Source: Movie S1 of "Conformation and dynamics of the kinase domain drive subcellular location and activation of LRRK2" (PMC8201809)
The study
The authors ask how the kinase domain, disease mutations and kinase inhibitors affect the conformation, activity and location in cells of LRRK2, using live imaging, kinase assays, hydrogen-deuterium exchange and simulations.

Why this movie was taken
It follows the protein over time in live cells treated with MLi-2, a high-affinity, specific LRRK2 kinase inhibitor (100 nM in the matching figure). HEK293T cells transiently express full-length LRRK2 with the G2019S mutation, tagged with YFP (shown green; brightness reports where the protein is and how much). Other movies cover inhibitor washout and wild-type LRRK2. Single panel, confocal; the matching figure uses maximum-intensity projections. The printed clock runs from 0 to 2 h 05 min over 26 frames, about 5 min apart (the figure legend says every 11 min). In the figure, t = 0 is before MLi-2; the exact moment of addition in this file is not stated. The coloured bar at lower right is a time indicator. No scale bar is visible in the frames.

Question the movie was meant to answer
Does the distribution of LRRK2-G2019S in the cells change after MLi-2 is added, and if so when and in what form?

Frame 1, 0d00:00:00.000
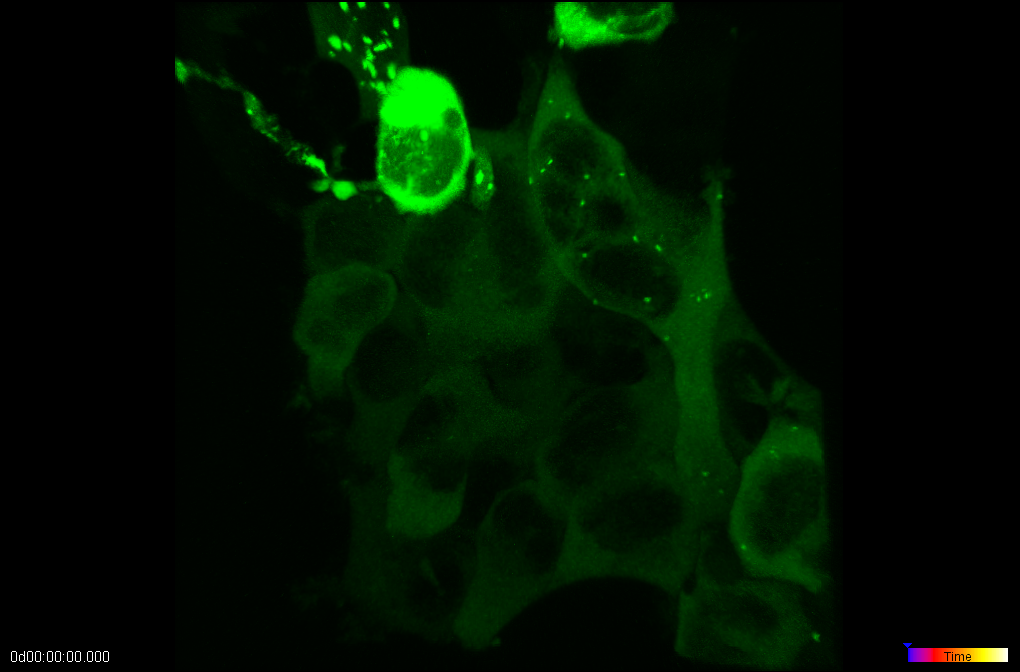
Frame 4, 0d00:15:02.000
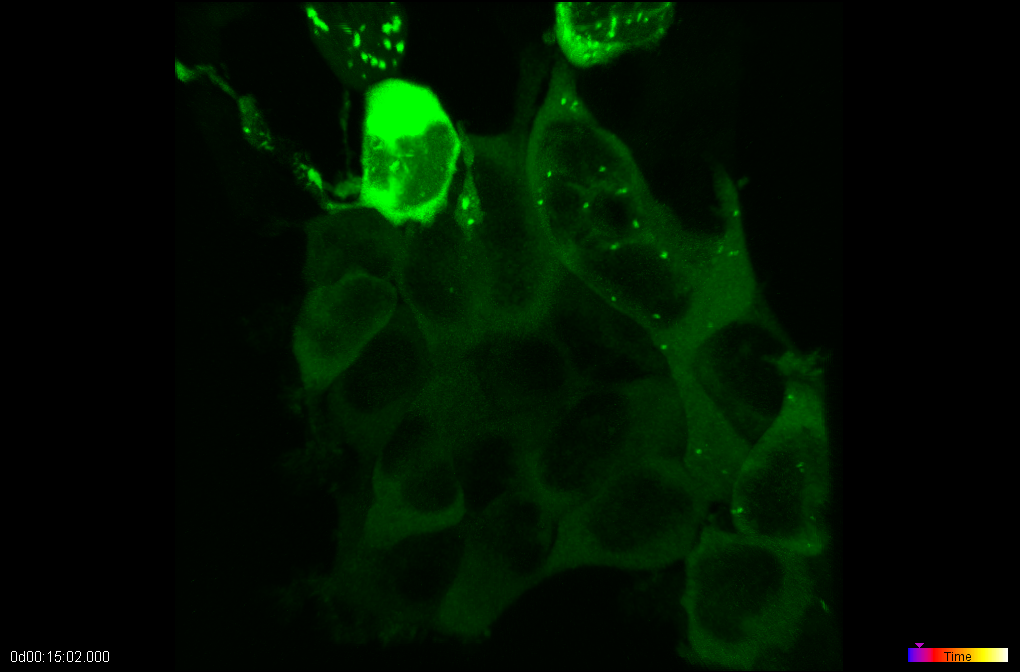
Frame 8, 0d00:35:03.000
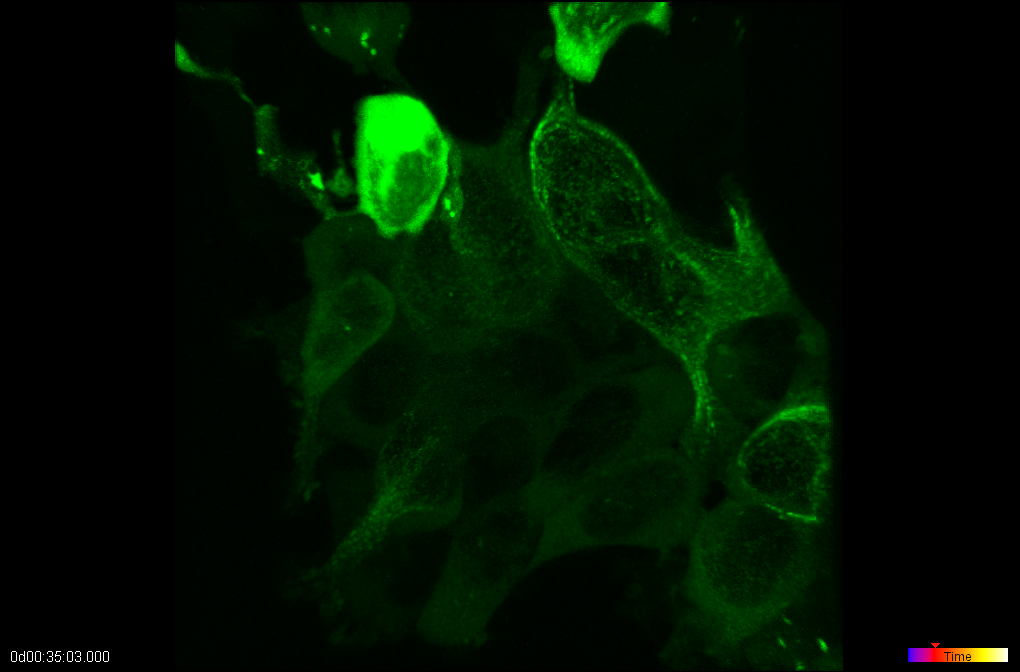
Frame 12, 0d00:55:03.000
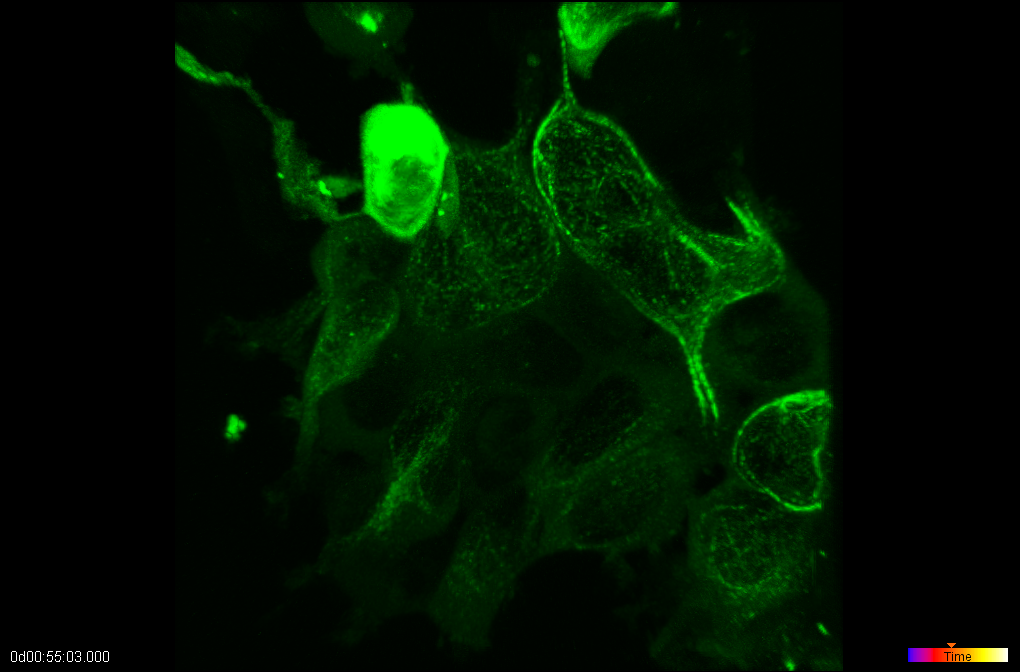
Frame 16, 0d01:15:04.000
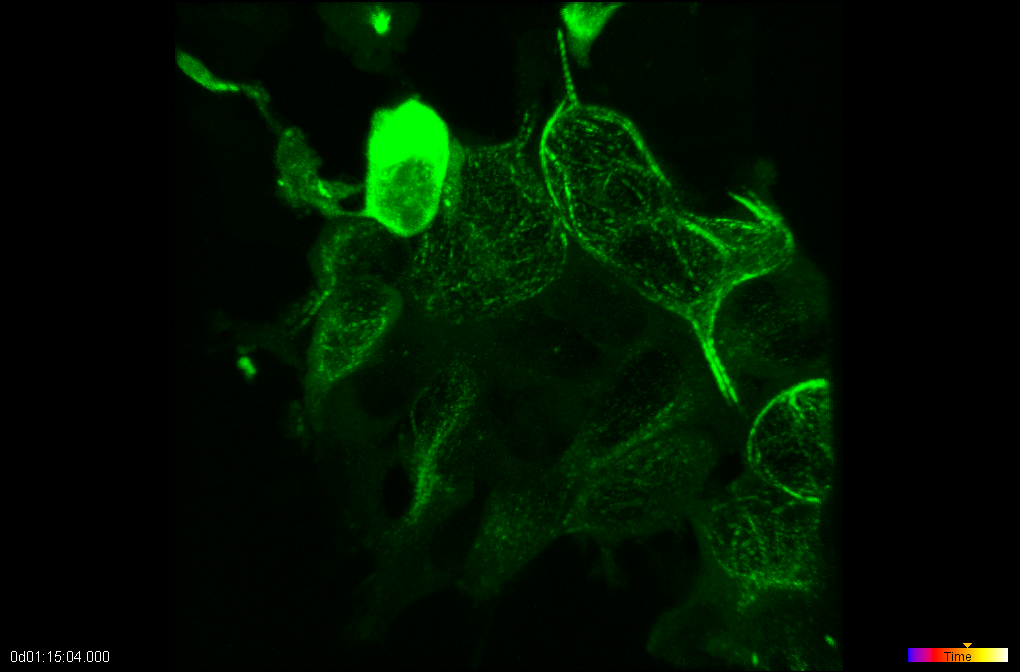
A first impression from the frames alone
Mobile LRRK2 puncta disappear as the filament network forms. In frames 1-5 roughly a dozen bright dots and short rods, some in pairs, move around the nuclei in otherwise smooth cytoplasm. They are still visible in frame 6, when the cytoplasm first turns grainy. By frames 8-10 few or none stand out, while mesh and bundles fill the cell. The notes follow the puncta only to 15 minutes and do not account for their loss. Inference: the puncta may be a reservoir (small assemblies or a membrane-bound pool) that gives up LRRK2 to filaments, possibly because the inhibited closed kinase prefers the lattice to membranes. Alternatively they persist but are hidden among equally bright filaments, or they sit on the first filaments and seed them. These options predict different roles for membrane-bound LRRK2.

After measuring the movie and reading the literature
Bright LRRK2 dots fade as filaments form
After a drug makes the Parkinson's kinase LRRK2 line up in filaments, bright LRRK2 dots that were there beforehand fade in three of the five cells or cell groups examined, and in the main cell they hold far too little protein to have supplied the filaments.

Two limits come first. No vehicle-treated movie or membrane marker exists in these files, so a drug cause and the identity of the dots cannot be tested. And what is shown is fading, not full disappearance.

LRRK2 in these cells starts mostly diffuse, with bright dots around the nuclei. The large multinucleate cell has 15-17 strong dots in each of the first five frames; drug went in just after frame 2. Seven isolated dots, chosen from 13 automatic tracks, hold steady through frame 4 and fall to 0.74, 0.64, 0.46 and 0.33 in frames 5-8, all seven of seven. Of the other six, four were low at frame 8, one ended early and one rose. The sum over all dots shows no clear fall by frame 6, so I do not claim that fading comes before the grainy cytoplasm of frame 6; the two go together at this sampling.

The dots are not simply hidden. Early bright dots pasted into frames 7-8 are found 87-88% of the time, and width is steady. Cell signal dips only 5-10%. In the cell at the top edge, large bodies fall from about half of visible signal to 16% by frame 8, before a star-shaped mass grows, although that cell is cut by the frame and its total signal also falls.

Counting all five cells or cell groups examined, three show fading: these two and one wild-type cell in Movie S3, where summed bright objects halve but peak strength stays flat. The S3 upper cells show no sustained fall, and dots in a neighbouring sliver of cell look lasting by eye.

The reservoir idea fails as main source in the main cell: dots hold 2-3% of signal, and filament excess gained by frame 10 is about seven times that. What remains is unloading, either because inhibited LRRK2 is no longer held on membranes or because filaments drain the shared pool. The first fits reports that such dots are probably vesicle-bound and that retention needs kinase activity. Against a general rule, I2020T cells keep puncta beside filaments under MLi-2 and Golgi LRRK2 with Rab29 resists a type I inhibitor.

The source paper describes satellite structures appearing after drug and does not mention earlier dots fading. Its rebastinib stills show dots at 2-3 h, a rough time control only. Nearest known work is the G2019S puncta study; new here is their fading in live cells after MLi-2. A modest finding in few cells.

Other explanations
1) Hidden among filaments: unlikely through f8 (87-88% of pasted dots found; tracked dots dim); not testable from f9. About 10%.
2) Photobleaching, defocus, drift: cell total dips only 5-10% and recovers, width steady. About 5%. The top cell is cut by the frame, so movement out of view is a separate worry there.
3) Puncta seed the filaments: grain appears at many sites (18 interior spots at f5, 116 at f8), so a dozen dots are not the only seeds in the main cell; the star-shaped mass in the top cell grows around a late body that could be a seed or the microtubule centre. About 10% for the main cell, open for the top cell.
4) Competition only: filaments drain free LRRK2 and dots lose by exchange. Since the order of fading and grain is unresolved, this is not excluded; the steady lowest-decile level (23-26) is weak evidence against, as projection blurs it. About 30%.
5) Spontaneous turnover, no drug effect: only two pre-drug frames; dots steady to f4. Rebastinib cells in Fig. 2B have dots at 2-3 h, but those are stills of other cells, and dots are not followed. Rebastinib IC50 on G2019S is 737 nM in vitro, so 100 nM is a rough time control at best. About 15-20%.
These overlap and do not sum to one.

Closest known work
Nearest: PMC7321188 (opened at passages): LRRK2-GFP in bright, mobile perinuclear puncta, larger and brighter for G2019S, judged most likely vesicle-bound. Same starting structures; no inhibitor course in the passages found. Left as new: fading of such puncta after MLi-2, followed in live cells.
PMC9576273 (opened at passages): LRRK2 membrane retention depends on kinase activity through phospho-Rabs in vitro; could explain unloading, but with MLi-2 LRRK2 aggregated there.
PMC3631100 (opened at passages): H-1152 moves diffuse GFP-LRRK2 into fibrillar pools on microtubules, fixed cells, 90 min; no loss of earlier puncta.
PMC13405622 (opened at passages): I2020T cells show filaments plus puncta with MLi-2, mostly puncta with GZD-824; static; speaks against loss as a rule.
PMC8589421 (opened at passages): inhibitor potencies; LRRK2 with Rab29 stays on the Golgi under a type I inhibitor, so not all membrane pools unload.
PMC8675653 (abstract only): kinase inhibition reverses lysosomal Rab8a sequestration by mutant LRRK2.
PMC5034242 (abstract; keyword read gave only references): inhibition can lower LRRK2 protein by the proteasome.

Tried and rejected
Raw spot counts fail after frame 6, because filament pieces count as spots. Summed puncta signal in the main cell shows no fall by f6 compared with f1, so the claim that fading precedes grain, made in my first draft, is withdrawn. In S3 the peak measure is flat where object sums fall, and the upper cells show no sustained fall. One of the 13 main-cell tracks rose at f8 and several rose again later. The sliver cell beside the very bright cell was not measured: the regions missed it or took in its neighbour; by eye its dots last to at least f12. Return of puncta after washout: not convincing. Grain measure in the top cell is dominated by the bodies, so 'smooth cytoplasm' there is by eye.

